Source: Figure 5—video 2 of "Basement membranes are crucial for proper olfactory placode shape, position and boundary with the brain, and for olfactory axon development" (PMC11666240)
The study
The authors use the zebrafish sly mutant, which affects Laminin γ1, a major basement membrane component, to ask what basement membranes do as the olfactory placode, neighbouring brain and olfactory axons develop.

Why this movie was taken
To compare cranial neural crest cells around the placode in live control and sly mutant embryos. Tg(neurog1:GFP) (green) labels olfactory placode and brain neurons. Injected sox10(7.2):KalTA4 plasmid drives UAS:RFP (red) in a mosaic subset of neural crest cells and their derivatives; in the mutant a few brain neuroepithelial cells are also red. In the last frame, left is the green/red merge and right is red alone. Confocal, dorsal view, left side of the embryo only, lateral to the left; 16 to 32 hours post-fertilisation, one image every 10 min, clock in minutes. The caption says average projection, the title card maximum. Coloured arrowheads are the authors' pointers. Scale bar 20 µm. The file opens with a title card; the order of the embryos is not confirmed.

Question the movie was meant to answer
Where do the labelled neural crest cells go relative to the placode, eye and forebrain over time, and does this differ between control and sly mutant embryos?

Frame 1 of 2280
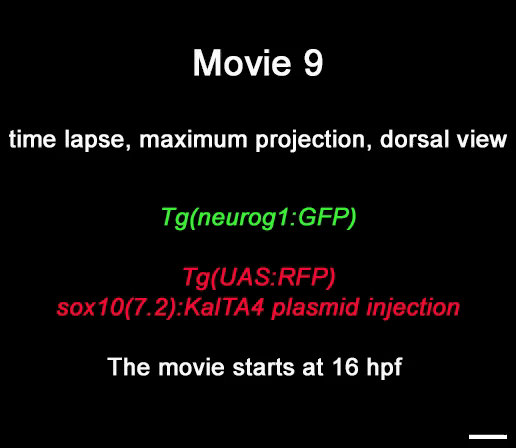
The olfactory placode forms beside the forebrain as its neurons gather into a compact cluster, while cranial neural crest cells migrate from the dorsal neural tube through the narrow spaces between placode, eye and brain. In zebrafish, the placode coalesces between 15 and 21 hpf, and its pioneer axons form during that movement, as cell bodies move laterally while their axon tips stay attached to the brain (PMC5561127). From other work, crest cells are known to contribute to the skeletal and connective tissue around the nose; whether some also become olfactory neurons is disputed (PMC3601810, PMC5749950).

Each of these tissues is normally bounded by a basement membrane, a sheet built on a laminin network. Crest cells probably use it both as a substrate, gripped through integrins, and as a wall keeping them out of neighbouring epithelia. Without Laminin γ1 the sheet cannot assemble properly, so crest cells might stall, take other routes or stray into tissues they normally skirt. Neurog1:GFP will mark placode and brain neurons; sox10-driven RFP will mark only some crest cells, so an empty area need not lack crest.

No embryo is visible yet: this title card only sets the start at 16 hpf, when crest migration into the head should be under way and the placode still assembling.

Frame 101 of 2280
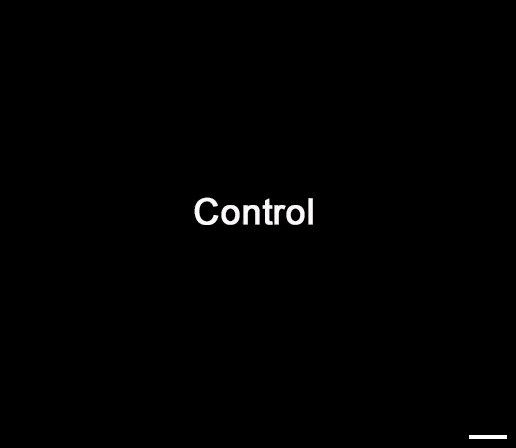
The control embryo comes first, so the next sequence should show crest migration with Laminin γ1 available and basement membranes able to assemble around placode, eye and forebrain. The card settles the order of the embryos but shows no tissue, so nothing can yet be said about how the cells behave.

In such an embryo, crest cells would be expected to keep to the seams between the epithelia, moving along matrix-lined surfaces without entering them, while the neurog1:GFP placode neurons compact beside the brain. That gives three things to compare with the sly mutant later: whether RFP-labelled crest cells reach the placode's borders, when they arrive, and whether they stay outside the GFP-labelled clusters. Because projection flattens depth, an RFP cell overlapping the placode could lie above or below it, so overlap alone will not prove invasion.

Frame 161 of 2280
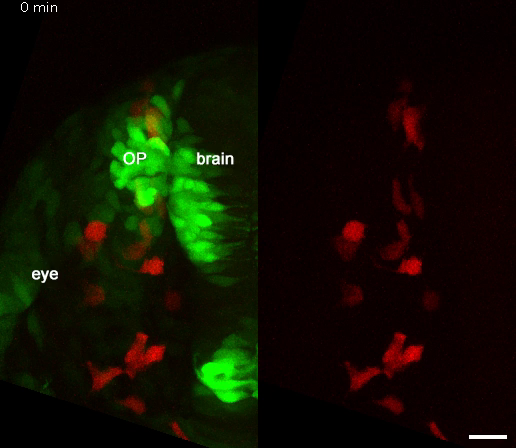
In the control, crest cells have already entered the corridor between eye and brain by 0 min (16 hpf), and some have reached the placode. RFP-labelled cells are scattered from the posterior head forward, with dimmer, elongated cells at the placode's posterior edge and along its seam with the brain. The posterior cells are branched, as expected of mesenchymal cells extending protrusions, though direction cannot be judged from one time point. The rounder cells could be preparing to divide or simply less polarised.

The neurog1:GFP placode neurons already form a compact cluster against the forebrain. Brain neurons taper toward the midline, probably still attached to the ventricular surface, and a smooth edge separates the two tissues, consistent with a basement membrane there. RFP cells also overlap the anterior placode; they may lie over or under it.

Because the first crest cells arrived before filming, the movie can time only later arrivals.

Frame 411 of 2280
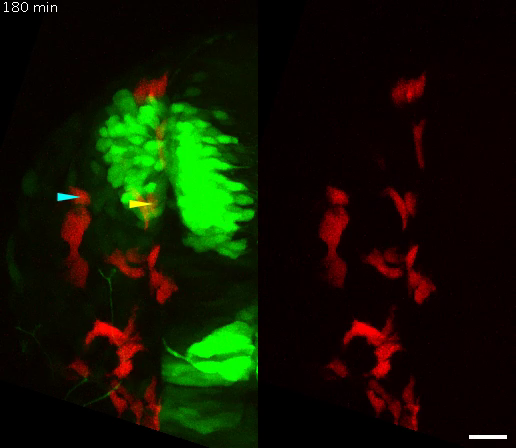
Over these three hours (16 to 19 hpf), the control crest cells settle around the placode more than they advance. The lateral cell marked by the cyan arrowhead, between eye and placode, ends only about 20 µm anterolateral of where it began, despite extending and retracting protrusions throughout. The yellow-marked cell stays at the placode's posteromedial edge. A second body beside it stretches forward over or under the placode until about 100 min, then fades by 170 min, probably leaving the imaged depth. Another cell stretches thin along the placode–brain seam, probably pressed against the laminin sheet that already covers the brain in another control embryo of this study.

The cell overlapping the anterior placode rounds up at 40 min and is two bodies by 50 min, so crest divides here as well as arriving; RFP at this site then sits mostly at the front rim, favouring a surface position over integration. Behind, branched crest cells become more numerous.

The placode neurons form a smoother, longer oval, and neurog1:GFP brightens across the forebrain as more neurons differentiate or reporter accumulates. Fine, branched GFP processes also grow among the posterior crest cells, probably trigeminal sensory axons.

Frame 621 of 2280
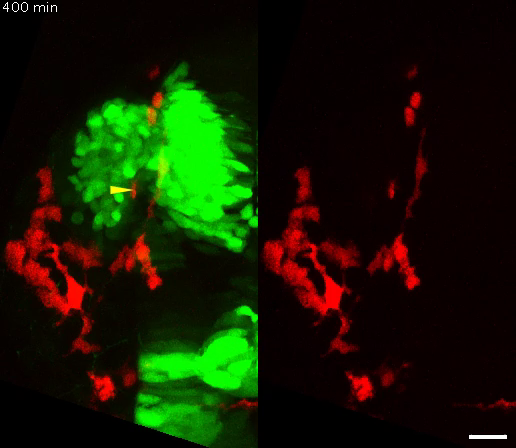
The control crest cells now add a fresh arrival to the corridor between placode and brain, the first the movie can time. From about 310–330 min a cell from the group behind the placode pushes a process forward into the seam; by 400 min it is a thread about 50 µm long along the brain's edge, probably drawn out by confinement and forward traction. Ahead of it, the earlier seam cell shortens, rounds up and is two bodies at 400 min, so it has divided in place, while the crest at the placode's front rim thins and fades.

The placode rounds up, its lateral edge shifts about 13 µm from the brain, and a GFP-free notch opens on its medial side, where the yellow-marked cell remains. Such lateral movement is known to stretch out pioneer axons anchored at the brain (PMC5561127). The cyan-marked cell's displacement up to 360 min largely follows it, while cells behind gather into a denser mass between eye and placode.

Not all crest cells head for the nose: a bright posterior cell withdraws its forward process and moves toward the midline, overlapping the brain and probably crawling over its surface.

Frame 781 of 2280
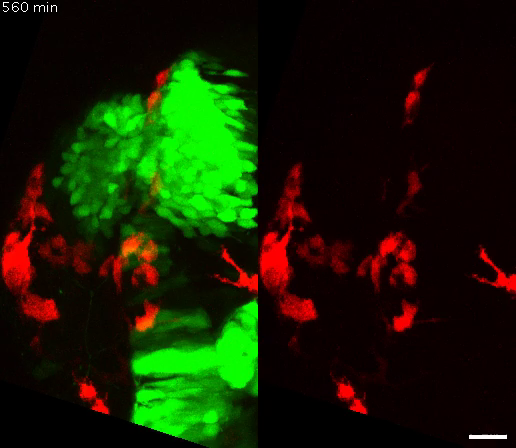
The control crest cells are now filling in around the placode while the earliest arrivals mostly hold their ground. In the placode–brain seam, the two daughters of the earlier division lengthen from 420 min and line up as spindles. The thread-like newcomer shortens to about 40 µm by 430–450 min, stretches forward again until its tip meets the rear spindle at 470–510 min, then pulls back to about 28 µm. Its body makes no headway, so it probes the seam repeatedly without gaining a hold further forward. The yellow-marked cell dims and stays put.

Supply continues from behind. A cell advances along the lateral edge of the brain, stretches toward the cluster behind the placode at 480–500 min, then shortens. Further back, a bright cell compacts at 480 min and is two round bodies at 490 min, so it has probably divided. A bright branched cell moves anterolaterally about 35 µm and compacts against the eye–placode mass. Near the midline, another branched cell enters behind the forebrain; whether it is the one that left earlier is unclear.

The placode broadens yet stays compact, with crest mainly around its margins, consistent with intact epithelial boundaries.

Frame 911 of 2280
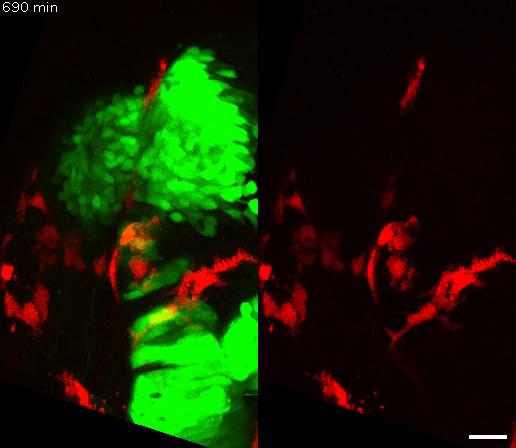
The control crest cells stay mobile behind the placode and over the brain, while those beside the placode change places little. The branched midline cell reverses toward the side, covering about 25 µm. A cell at the brain's lateral edge sends a thin process toward it from 580 min; by 640 min the two overlap end to end, and the edge cell then moves inward. They probably touch and pull on each other or share a surface track, though projection cannot prove contact, or that overlapping GFP cells are entered.

In the placode–brain seam, the anterior spindles persist. The medial notch closes and brain and placode now meet along a straighter line. As it closes, the newcomer withdraws its process from the brain's edge and shifts about 12 µm laterally, ending in the rear of the seam, so it stays between the tissues and is probably carried by their closing up. Behind it, another cell curves thinly around the cluster.

The bright cell in the eye–placode mass slips laterally out of view, so its earlier compaction was only a pause. The posterior pair becomes granular and leaves puncta from about 640 min, perhaps dying or shedding fragments.

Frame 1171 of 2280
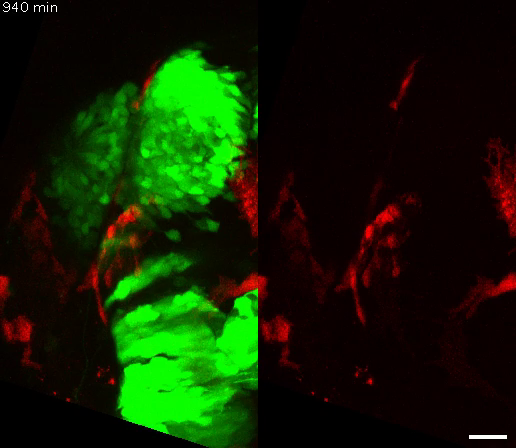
By 940 min (about 31.7 hpf) the control crest cells have wrapped the placode's margins and are still dividing there. In the cluster behind the placode, one cell has become two small round bodies at 830 min, beside another that is rounded until 840 min. At 870 min a spindle in the placode–brain seam becomes a rounded doublet, and its daughters draw about 13 µm apart along the seam by 940 min, so proliferation helps to fill it. At the seam's rear, the former newcomer thins into a faint thread. The bodies between eye and placode stretch into a strip along its posterolateral border, probably flattening on the boundary matrix.

The two midline cells overlap until about 770 min, then part: one crosses roughly 50 µm forward to the forebrain's medial side, the other withdraws toward the posterior midline. This resembles contact repulsion, known in crest elsewhere (PMC5536867), though a guidance cue could also separate them.

The granular posterior cell rounds up from about 760 min and breaks into puncta by 850 min, strengthening the case for cell death. Meanwhile placode neurons align radially around a GFP-poor centre, probably pointing dendrites toward the future nostril opening.

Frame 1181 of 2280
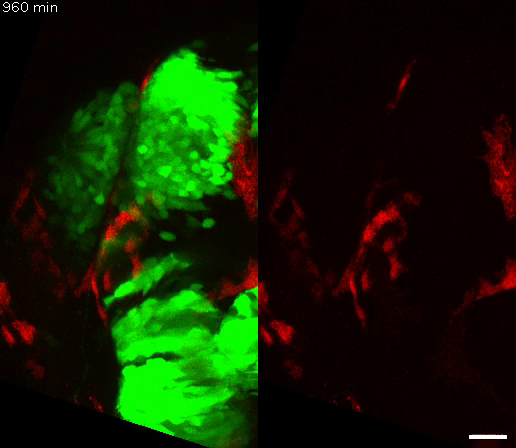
By 960 min (32 hpf) the control crest cells have settled into a stable arrangement around the placode, while the one over the forebrain still migrates. That cell's protrusive front advances about 12 µm in 20 min and its visible rear follows, so it is travelling rather than just stretching. It keeps moving long after parting from its neighbour, so any repulsion probably only set its direction, and its own polarity or a guidance cue now sustains it.

The front daughter in the placode–brain seam and the strip between eye and placode hold their positions, while the rear daughter dims. In the cluster behind the placode, one thin cell grows thicker and brighter without spreading into the GFP-labelled placode. The posterior puncta disappear by 950 min and others show up nearby at 960 min; fragments may be drifting out of the imaged depth or being engulfed.

The placode stays compact. The control baseline is therefore crest at the placode's margins and in the seam, with no clear mixing among its neurons.

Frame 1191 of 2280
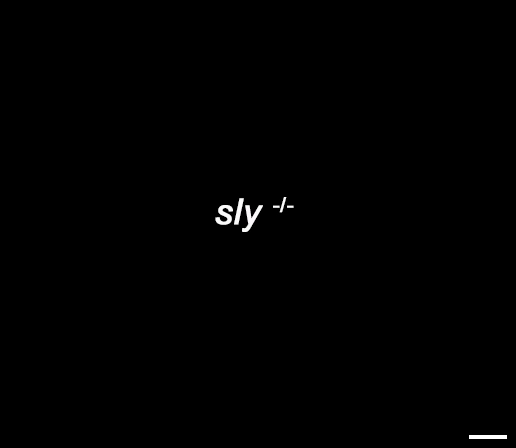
The homozygous sly mutant comes next: an embryo without functional Laminin γ1, whose basement membranes should fail to assemble properly around placode, eye and brain. The control recording ended at 960 min with no further cell movement, and no mutant tissue is visible yet.

Losing laminin need not stop the crest, since in other systems crest cells also migrate on fibronectin. If laminin mainly guides or supports migration, mutant cells should reach the placode late, sparsely or by other routes. If it mainly acts as a barrier, they should arrive but lose their place in the seam or mix with placode and brain neurons. A seam distorted by misshapen tissues could also displace them indirectly.

Some RFP cells in this mutant are brain neuroepithelial cells, so RFP inside the brain is not by itself crest invasion; mosaic labelling also makes cell counts a poor comparison.

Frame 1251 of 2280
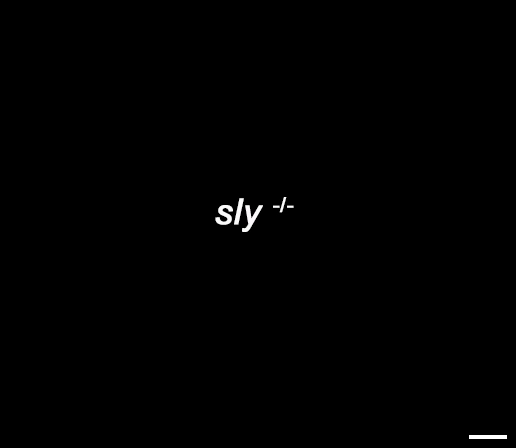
The sly mutant's tissues are still out of view behind its title card, so this interval adds no evidence about how crest cells behave without Laminin γ1, and the predictions made at the start of this section stand untested.

The first mutant frames will be most informative at the placode–brain seam. In the control, crest cells already lay there and at the placode's posterior edge at 16 hpf. If mutant crest cells are there too at the same age, their early migration toward the placode cannot depend strictly on laminin, and any later difference would point to a failure to keep cells and tissues in place. If the seam lacks RFP, delayed migration, a missing or misshapen corridor and sparse mosaic labelling would all remain possible, and only the later frames could begin to separate them.

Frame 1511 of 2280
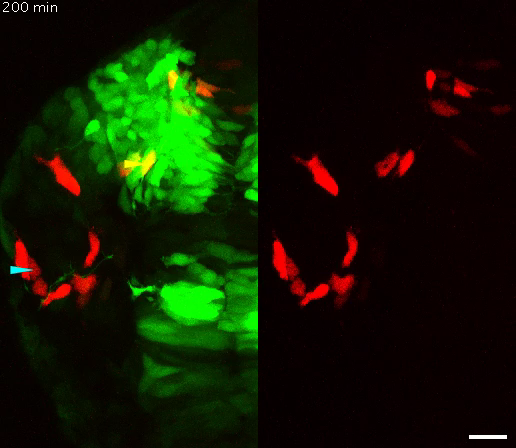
In the sly mutant, crest cells still reach the placode, move and divide, so early migration does not strictly require Laminin γ1. At 0 min, RFP cells already touch the placode's posterior edge, and one overlaps its centre before fading by 110 min, probably leaving the imaged depth. A cell behind the placode travels about 60 µm forward and laterally by 200 min, into the space beside the eye. Other cells advance from behind, one splitting in two at about 80 min, and gather near the cyan-marked cell, which itself shifts about 20 µm.

The posterior-edge cell widens by 70 min, rounds at 90 min and is two adjoining bodies at 100 min, as expected of division. The front one, marked by the yellow arrowhead, extends a process into the GFP-labelled tissue, then shortens. Placode and tapered brain neurons abut without the control's clear edge, consistent with a weakened boundary, though projection cannot prove mixing. Spindle-shaped RFP cells on the medial side may be neuroepithelial.

Brain neurons also extend a branched process laterally from 110 min, probably an axon; a comparable control process reached the brain's edge at 180 min.

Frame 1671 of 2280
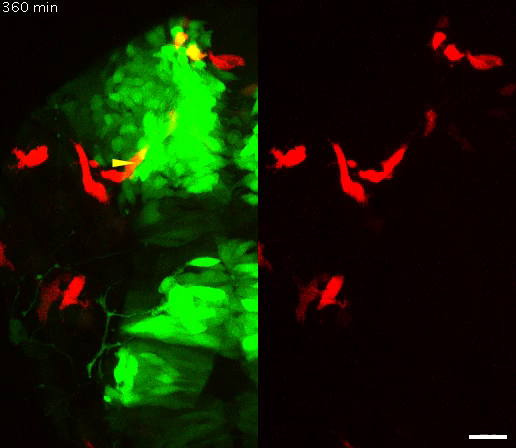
Without Laminin γ1, crest cells keep advancing and collect at the placode's posterior border, so from 19 to 22 hpf their motility and approach look largely intact. A cell behind the placode covers about 35 µm between 220 and 280 min, trailing a thin tail, and wedges between the lateral cell and the yellow-marked one. By 360 min it and the yellow-marked cell form an almost continuous strand at the posterior junction of placode and brain. A cell further to the side sends a long process forward at 330 min and its body follows about 30 µm by 360 min, showing that protrusion and traction still work, perhaps on fibronectin.

The lateral cell rounds at 280 min and is two round bodies at 290 min, so it divides at the border, then its daughters lengthen together. The cyan-marked cell leaves the field laterally.

The neurog1:GFP forebrain is now brighter than the placode, and a faint RFP body lies along their junction, possibly crest or neuroepithelium. Behind, the brain-derived process lengthens and branches beyond the brain's apparent edge, like an exploring axon; a weak basement membrane may permit this exit.

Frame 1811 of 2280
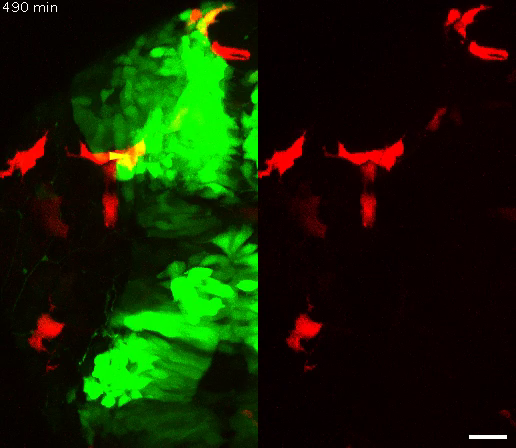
In the sly mutant, crest cells now line the placode's posterior border, so Laminin γ1 is not strictly needed for them to spread along it. The touching cells rearrange from 380 min. One sends a process forward along the lateral flank, then retracts it by 490 min and flattens against the border. The yellow-marked cell rounds from 400 to 470 min, then stretches out to meet it without dividing. Together they make a band about 35 µm long, while two dimmer bodies, probably the daughters of the recent division, stay behind as a column. Overlap with neurog1:GFP is mostly at the placode–brain junction, where projection cannot prove mixing.

Behind, two overlapping crest cells part after 380 min: the dim one moves about 40 µm forward, and the bright one backs off about 20 µm but reaches after it until 470 min. Contact repulsion, as suggested in the control, may not need laminin.

GFP-poor gaps open in the lateral placode, perhaps as its neurons begin radial alignment. The brain-derived process fragments from view, by retracting or leaving the imaged depth.

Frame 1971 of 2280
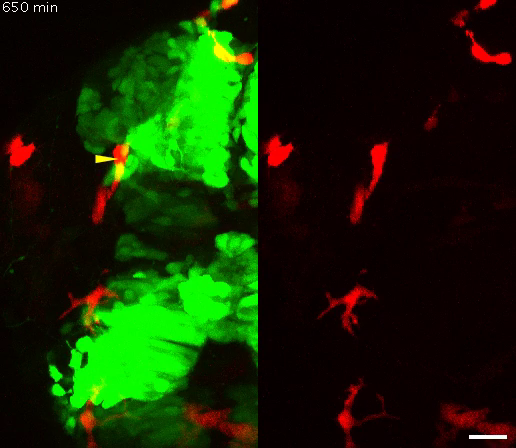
The sly mutant's crest cells stop holding the band behind the placode. The lateral member pulls away from the yellow-marked cell by 550 min, moves roughly 25 µm forward and outward along the placode's flank by 570 min, then disappears by 630 min, probably into another depth. The yellow-marked cell stays at the posterior placode–brain junction, turns lengthwise and grows a rear process; by 650 min it overlaps the dim cell behind it. A place at this junction can therefore be kept without Laminin γ1, though no clear entry into the seam is seen.

Behind, a crest cell extends processes toward the brain from 550 min and travels about 30 µm to overlap its edge, resembling the control's surface migration. Bright GFP-labelled bodies bulge from the posterior brain's lateral edge and appear separated from it from about 570 min, where the control's edge stayed smooth. They are probably neurons escaping through a weakened basement membrane, as hindbrain motor neurons do in laminin α1 mutants (PMC2857861).

The lateral placode gaps merge into a deep cleft from about 570 min with elongated neurons fanned beside it, supporting radial alignment, though in a misshapen placode.

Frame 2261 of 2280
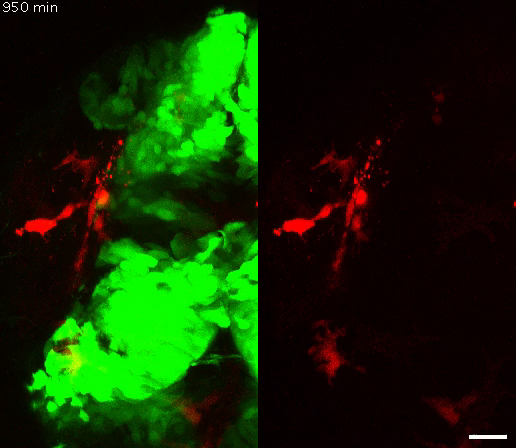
In the sly mutant, labelled crest cells lose their foothold at the posterior placode–brain junction. The yellow-marked cell stretches along it at 700 min, turns beaded by 750 min and sheds round puncta from 750–770 min, probably dying. A control cell away from the placode also fragmented, so the mutation need not be the cause.

Motility persists. The cell behind stretches forward among the fragments from 790 min, and RFP again overlaps the junction until about 870 min before only puncta remain. The branched cell from the posterior brain's edge advances about 40 µm to join this column by 890 min, where identities blur. Meanwhile the lateral cell retreats about 40 µm and extends a process toward it. From about 920 min a dim branched cell lies some 15 µm behind the placode. Unlike the control, no intact labelled crest cell clearly occupies the seam or placode flank, pointing to weak retention or an altered corridor, though sparse labelling limits this; a dim RFP pair inside the forebrain's GFP is probably neuroepithelial.

The placode still curves around its GFP-poor cleft. Its forebrain neighbours become patchy and less sharply bounded, and GFP-labelled bodies accumulate outside the posterior brain, strengthening the case for neuronal escape.

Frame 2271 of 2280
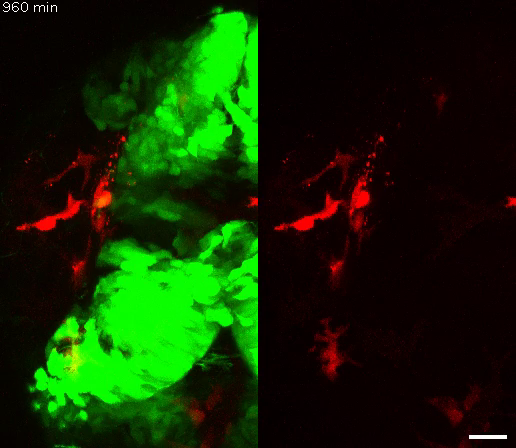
Without Laminin γ1, the crest cells remain motile at 32 hpf but have not settled around the placode as the control's did. Over ten minutes the lateral cell thickens its leading process and its body shifts about 5 µm toward the column behind the placode, so it is pulling itself forward as well as reaching. A dimmer cell nearby extends a long lateral process, while the column's faint rear condenses into a compact body joined by a thin thread, perhaps a second cell or a contracting tail.

Only puncta mark the posterior placode–brain junction, and no intact RFP cell clearly fills the seam or the flank beside it. In these two embryos, loss of laminin spares migration toward the placode but is associated with poor settling at its margins, probably through lost adhesion or a distorted corridor. One cell's apparent death and mosaic labelling could exaggerate the difference, and projection cannot establish invasion of the placode or brain.

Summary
Cranial neural crest cells crawl into the spaces around the olfactory placode, pulling on protrusions, squeezing between tissues that basement membranes normally line, and dividing there. In the control, labelled crest has already reached the placode at 0 min (16 hpf). A new cell stretches about 50 µm along the placode–brain seam by 400 min, probes forward again at 470–510 min, then shortens and settles in the rear of the seam. Seam cells also divide in place at 400 and 870 min. By 960 min (32 hpf), crest occupies parts of the seam and the posterior and lateral margins, the placode stays compact, and other crest cells migrate over the brain.

In the sly mutant, crest also touches the placode at 0 min, divides at its border at 100 and 290 min, and forms a band there by about 360–500 min. The band breaks up from 550 min: one cell leaves along the flank, another fragments from about 750–770 min. Crest behind them remains motile at 960 min, while the placode is cleft and the forebrain outline irregular. Crest therefore approaches and divides without Laminin γ1, but lasting placement probably depends on intact matrix or the corridor it shapes.

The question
Partly answered. In both embryos, labelled crest is beside the placode by 16 hpf (frames 161 and 1511) and keeps moving. Control crest comes to border the placode, and labelled cells stay in the placode–brain seam, joined by a later arrival (621, 1181). Mutant crest gathers at the posterior border (1671) but leaves or fragments, with no intact crest cell clearly in the seam at the end (1971–2271). A dim mutant RFP body overlapping the junction from about 310 min ends up inside the forebrain's GFP and is probably neuroepithelium, but earlier seam entry cannot be excluded. The eye is marked by the authors only at 0 min and is faint afterwards, making later positions relative to it inferred. One embryo each, mosaic labelling and projection prevent firm conclusions about frequency or invasion.

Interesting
1. In the mutant, GFP-labelled bodies accumulate outside the posterior brain from about 570 min, while the control's edge stays smooth. Neurons may escape through a weakened basement membrane, as in laminin α1 mutant hindbrain (PMC2857861), though displaced ganglion cells or tissue deformation could look similar. Moderate confidence. Test by photoconverting brain cells, tracking them in 3D and staining laminin and collagen IV.

2. Crest cells divide at the placode's margins in both embryos, and control daughters separate along the seam. Local proliferation may help to fill the seam, and its onset does not need laminin. High confidence for division, low for its importance. Test with a nuclear crest reporter in many embryos and by blocking division.

3. Two control crest cells over the brain overlap until about 770 min, then part, one crossing about 50 µm to the forebrain's medial side. Two mutant cells also separate after 380 min. Contact repulsion may persist without laminin. Low to moderate confidence. Test with membrane and Rac reporters in 3D, N-cadherin perturbation and ablation of one partner.

4. Crest cells fragment in both embryos; the mutant cell does so at the placode–brain junction, leaving puncta. This probably reflects death, perhaps from lost matrix survival signals in the mutant, or phototoxicity or expression stress. Moderate confidence for death, low for cause. Test with a caspase reporter, unimaged siblings, many embryos and caspase inhibition.

